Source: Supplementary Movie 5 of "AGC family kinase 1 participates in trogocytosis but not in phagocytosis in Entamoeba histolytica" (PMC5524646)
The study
The authors look for proteins of this parasitic amoeba that bind the membrane lipid PtdIns(3,4,5)P3, and test whether two of them, the kinases EhAGCK1 and EhAGCK2, act in the ways the amoeba takes up material: fluid, red blood cells, dead cells, or fragments bitten from live cells (trogocytosis).

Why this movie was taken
It is part of a live-imaging set in which each kinase is followed with different targets. Here trophozoites (the amoeba's feeding form) constitutively expressing full-length EhAGCK2 with an N-terminal GFP tag (green) are mixed with live CHO cells pre-stained with a CellTracker dye (shown red; orange and blue dyes were used in the study, and which one is used here is not stated). Single confocal panel, 63x objective, 35 °C; 18 frames. The printed clock runs from 0.000 to 2.550 s, about 0.15 s per frame; the paper does not state the interval, so the clock may not be true elapsed time. No scale bar is visible.

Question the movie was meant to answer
Where is GFP-EhAGCK2 in the amoeba while it interacts with live CHO cells, and does this change over time?

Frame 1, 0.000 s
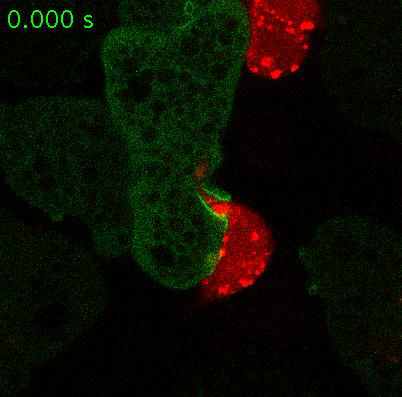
An *Entamoeba histolytica* trophozoite is caught mid-bite on a live CHO cell. In trogocytosis, the amoeba adheres to a living cell, draws a piece of it into a narrow, actin-driven invagination and pinches it off as an internal fragment. PtdIns(3,4,5)P3 made at the contact can recruit lipid-binding proteins, and AGC kinases such as EhAGCK2 are candidates for linking that lipid to the cytoskeleton and membrane. The movie asks where and when the kinase gathers during this process.

Most GFP-EhAGCK2 is diffuse in the cytosol, which surrounds numerous unlabelled vacuoles. It is concentrated, to about five times the cytosolic level, along both walls of a funnel into which CHO cytoplasm tapers, including the thin lip extending over the prey. The dyed strand narrows to a neck and ends in a fainter lobe deeper in the amoeba, so the bite is well advanced, though one optical plane cannot show whether the neck is still open. A second, weaker patch lies farther along the same contact, possibly another bite starting. The broad contact with the other CHO cell shows no comparable enrichment, so simply touching a cell need not recruit the kinase. A small kinase-rimmed ring with no dyed content lies where the feeder meets a neighbouring amoeba, so prey uptake is not the kinase's only site; fluid uptake is one possibility. The fainter neighbouring amoebae probably express less GFP or lie at another focal depth.

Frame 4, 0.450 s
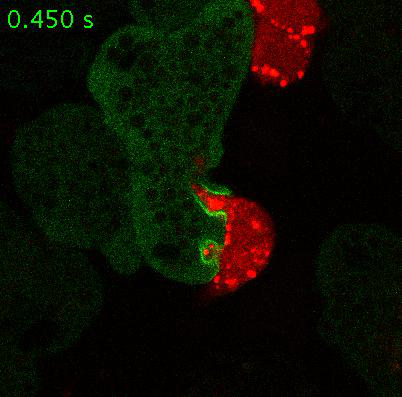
The amoeba has a second bite under way in the same CHO cell, confirming what the weaker patch suggested. There, EhAGCK2 sharpens from a hazy spot into a bright rim around CHO material containing strongly dyed granules. The rim first looks closed, but now opens toward the prey, so it is probably an obliquely cut cup still joined to the CHO cell rather than a finished trogosome. The kinase may be gathering as the cup forms, as expected if PtdIns(3,4,5)P3 builds up locally, but the granules sharpen at the same time, so the cup coming into focus could explain part of the rise; the lipid is not imaged here.

At the first bite, EhAGCK2 still lines the funnel walls and lip, while the inner lobe dims and its link to the funnel is no longer clear. That lobe has no kinase rim, hinting that EhAGCK2 leaves older ingested material, although scission or drift out of focus could both explain the fading. The flatter contact between the bites stays weakly labelled. On the feeder's far side, a tiny kinase-bright ring without dye appears briefly against a dim amoeba, another sign that the kinase also gathers away from prey. So much remodelling in 0.45 s suggests the clock understates real time.

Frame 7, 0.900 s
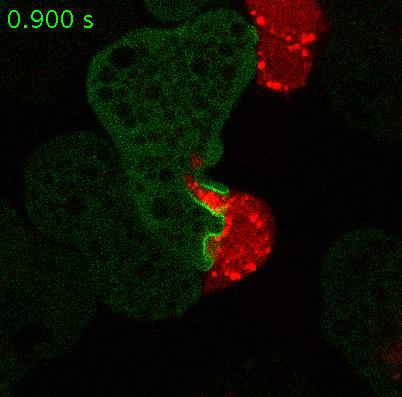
The second bite is widening rather than closing: its small rim unfolds into a broad cup, with EhAGCK2 continuous along the base and side walls. This supports the open-cup reading. The strongly dyed granules are no longer visible inside, so CHO material may have slipped back or left the plane, and no completed bite can be claimed here. The kinase stays on the membrane as it changes shape, probably held by a lipid such as PtdIns(3,4,5)P3 while actin reshapes the cup.

At the first bite, the funnel becomes more tube-like without lengthening much: its mouth narrows by about a quarter while CHO material thickens the inner end. EhAGCK2 lines its outer walls but fades toward the inner tip, suggesting release or weaker recruitment deeper in. The kinase on the flat membrane between the two bites has also risen and nearly joins them. The inner lobe brightens and rounds up, still without a rim, so its earlier dimming was probably a focus effect.

A short EhAGCK2 streak starts to appear where the feeder presses on the other CHO cell, so that contact can also recruit the kinase, at least locally. The feeding amoeba's lower lobe shrinks to a lip as a dim neighbour moves in to touch the first prey, showing no enrichment, though its low GFP signal limits that comparison.

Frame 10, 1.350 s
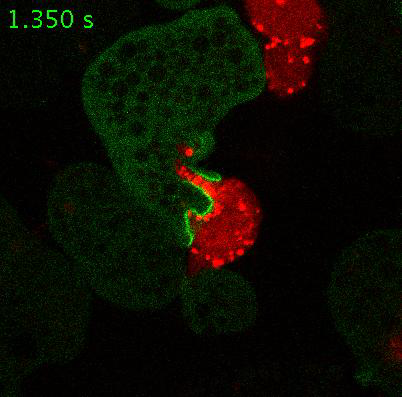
The amoeba now works the two bites as one continuous front. The membrane between them bulges into the CHO cell as a rounded lobe, and EhAGCK2 lines it without a break from the first funnel's lower wall into the second cup, at about seven times the cytosolic level. The kinase now marks membrane pushing into the prey, not only membrane drawing it in; PtdIns(3,4,5)P3 may have spread too.

The second cup's inner corner sharpens into a notch holding a strongly dyed granule, perhaps a renewed pull, though nothing has been severed. At the first bite the strand thins and becomes beaded, with EhAGCK2 still strong near the mouth and lip but scarcely detectable at the deep tip. The inner lobe now contains a compact bright spot and still lacks a rim, further evidence that the kinase marks early stages. A patch of kinase gathers in the cytoplasm just beside it.

At the other CHO cell, the EhAGCK2 streak peaks as a small point of the amoeba presses into the prey, then disappears within two frames while the contact remains and no dyed material is drawn in. The kinase can therefore be recruited briefly without a bite following; this was perhaps an aborted attempt. A dim amoeba profile abruptly appears below the first prey, either a fast pseudopod or a cell entering focus.

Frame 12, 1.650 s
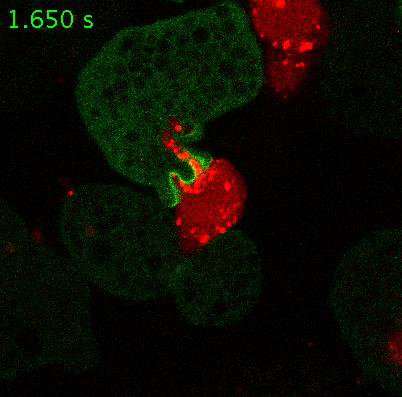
The feeding amoeba now hauls the CHO cell toward its own body while keeping both bites engaged. Its lower end shortens, the prey's granules travel with it, and a gap opens from the dim amoeba beside it. The inner lobe moves by about the same distance as the prey, so much of this is whole-complex traction, probably actomyosin contraction pulling through adhesion, rather than swallowing alone. The gap also shows that the kinase-lined second cup belongs to the feeding amoeba.

EhAGCK2 stays along the mouth, lip and intervening lobe under this pull, while a tongue of CHO cytoplasm fills the second notch. The first strand remains beaded and extends somewhat deeper, its tip still nearly free of kinase. Successive constrictions may be dividing it, but no scission is clear. A faint EhAGCK2 arc now borders a dark space beside the inner lobe, perhaps another cup; the lobe itself still lacks a rim.

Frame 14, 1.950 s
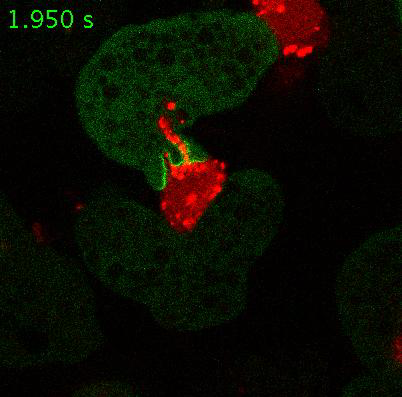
The second bite is being drawn out from a broad notch into a narrow cleft, with a dyed granule at its tip and EhAGCK2 lining the lengthening outer arm along the prey. At the first bite, the neck narrows near the mouth and the lip spreads into a foot on the CHO surface. Its EhAGCK2 edge thins, and the deep strand still lacks a rim. These changes fit local actin-driven squeezing, but the strand remains attached.

The compact inner fragment now looks separate from the strand in this plane. Beside it, the suspected cup looks more like a small vacuole holding a CHO granule; its kinase arc has roughly halved while the vacuole's outline stays crisp, which favours release after uptake over a loss of focus. In other work, EhAGCK2 is present only transiently at endocytic sites and leaves once uptake is complete (PMC11642994).

The two dim profiles join into what is probably one amoeba cradling the prey's opposite end, which tapers between the two feeders. This broad contact recruits no visible kinase, so adhesion alone may be insufficient, though its weak GFP limits the comparison.

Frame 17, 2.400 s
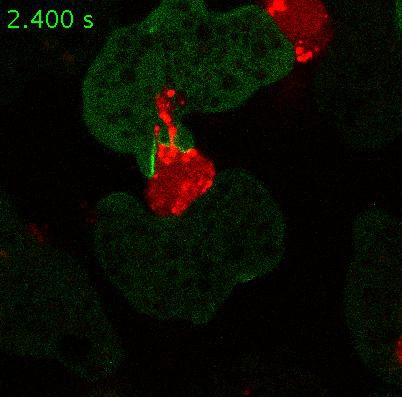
The second bite has now become a true second strand: the amoeba has drawn its cleft into a thin CHO thread with a bulbous, granule-bearing tip, repeating the course of the first bite. EhAGCK2 shows the same gradient, forming a bright, straight line along the outer arm near the mouth but little around the inner bulb. This strengthens the idea that kinase recruitment goes with active drawing-in at the mouth, and is lost or weaker deeper inside.

At the first bite, the lip has pulled back and rounded up, while EhAGCK2 has faded along the lobe between the bites to under half its peak. The strand stays beaded and threadlike at its mouth, but its deep end has swollen into a fainter lobe abutting the compact fragment, so that fragment's earlier apparent separation is uncertain.

The amoeba also extends a broad pseudopod on its side away from the prey, as prey and ingested material shift together in that direction; crawling probably adds to the traction. A small spot of EhAGCK2 gathers in the fold at the base of this pseudopod, and a kinase line forms on a concave stretch of the dim amoeba, neither with a dyed target. These may be fluid-uptake cups or motility folds. Neither CHO strand is visibly severed.

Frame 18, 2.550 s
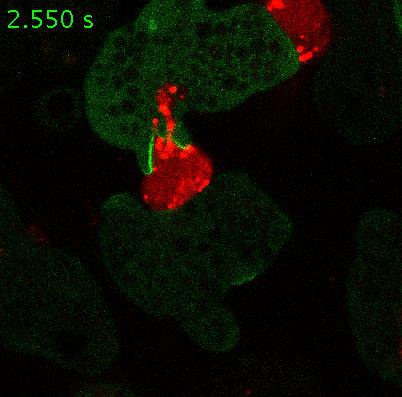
The amoeba stretches its second bite further. The granule-bearing bulb moves deeper about twice as far as the prey itself, and the thread behind it dims but can still be followed, so scission may be approaching but has not been seen; the thread could also be tilting out of the plane. EhAGCK2 still lines the outer arm and curls around its tip against the CHO cell, while the bulb has no rim. At the first bite, the kinase is somewhat stronger along the lip in this last frame, too brief a change to call recovery. The strand remains beaded and apparently attached.

Away from the prey, the kinase spot at the base of the feeder's own pseudopod grows brighter, with no dyed target. The dim amoeba pushes out a rounded pseudopod, and its nearby concave edge keeps a sharp EhAGCK2 line, also without dye, perhaps a fluid-uptake cup or a motility-related fold. Its low GFP therefore does not prevent detection of enrichment, which makes the lack of it at the CHO contact more meaningful. Overall, the kinase marks active mouths and lips and some prey-free folds, not older ingested material.

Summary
An *E. histolytica* trophozoite feeds on a live CHO cell by trogocytosis, drawing prey cytoplasm into narrow membrane tubes while GFP-EhAGCK2 moves between a cytosolic pool and the membrane of the bite. At 0.000 s, the kinase already lines the funnel and lip of an advanced bite, with a weaker patch at a second site. By 0.900 s, that patch has become a bright, open cup. By 1.350 s, the kinase runs unbroken between the bites along a lobe pressing into the prey. Around 1.650 s, the amoeba hauls the prey toward itself, probably by actomyosin contraction, and the first strand stretches into a beaded thread. From 1.950 to 2.550 s, the second cup narrows into its own strand, with the kinase concentrated along its outer arm. Deep strand tips and inner fragments lack a clear rim throughout, except a small vacuole beside the inner lobe, whose kinase arc fades. A kinase streak appears and vanishes at a second CHO cell (0.900 to 1.200 s) without a bite. A dimmer amoeba cradles the first prey without visible enrichment. Neither strand is clearly severed.

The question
The movie answers this partly. Location is clear: EhAGCK2 is mostly cytosolic but reaches about five to seven times that level on membrane at the bite mouths, walls and lips, and is scarce around deeper material (0.900, 1.650 and 2.550 s). It changes over time: it rises at the second bite (0.000 to 0.900 s, partly perhaps a focus effect) and along the membrane between the bites (peak near 1.200 s), then falls there to under half its peak while persisting on the second bite's outer arm (2.400 to 2.550 s). The best sign of release is the small granule-bearing vacuole, whose arc drops from about three times cytosol to near background between 1.350 and 2.100 s while the vacuole stays visible; its formation was not seen. In the companion movies, EhAGCK2 likewise fades from the rim around a dead CHO cell and from an undyed vacuole in an amoeba eating red cells. PtdIns(3,4,5)P3 is not imaged and this movie has no membrane or GFP-only control, though in other work GFP alone did not concentrate during CHO ingestion (PMC9122207). One plane shows one main feeder, and the clock makes rates unreliable.

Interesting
First, one amoeba runs two adjacent bites joined by a kinase-lined lobe. They may share one signalling domain, or the lobe may simply be where two cups meet. The continuity is clear, but its cause is a guess. Co-imaging a PtdIns(3,4,5)P3 sensor and actin in 3D, with PI3K inhibition, would test it.

Second, the second bite becomes lopsided, because EhAGCK2 stays strong on its outer arm as it fades on the other side and is scarce around the bulb. This could mark the side where membrane is still advancing. I am moderately sure of the asymmetry, though membrane tilt or folding could exaggerate it. A membrane dye and ratio imaging in 3D would separate these.

Third, the kinase also gathers where no dyed target is seen: small rings at amoeba borders (0.000 to 0.300 s), the base of the feeder's pseudopod and a concave edge of the dim amoeba (2.400 to 2.550 s). Fluid uptake would fit, since EhAGCK2 is reported to act in pinocytosis (PMC11642994), but motility folds are possible. The brief streak on the second CHO cell suggests that contact can trigger recruitment that is not sustained without a bite. These are few events, so confidence is low. Fluorescent dextran and tracking many cells would help.

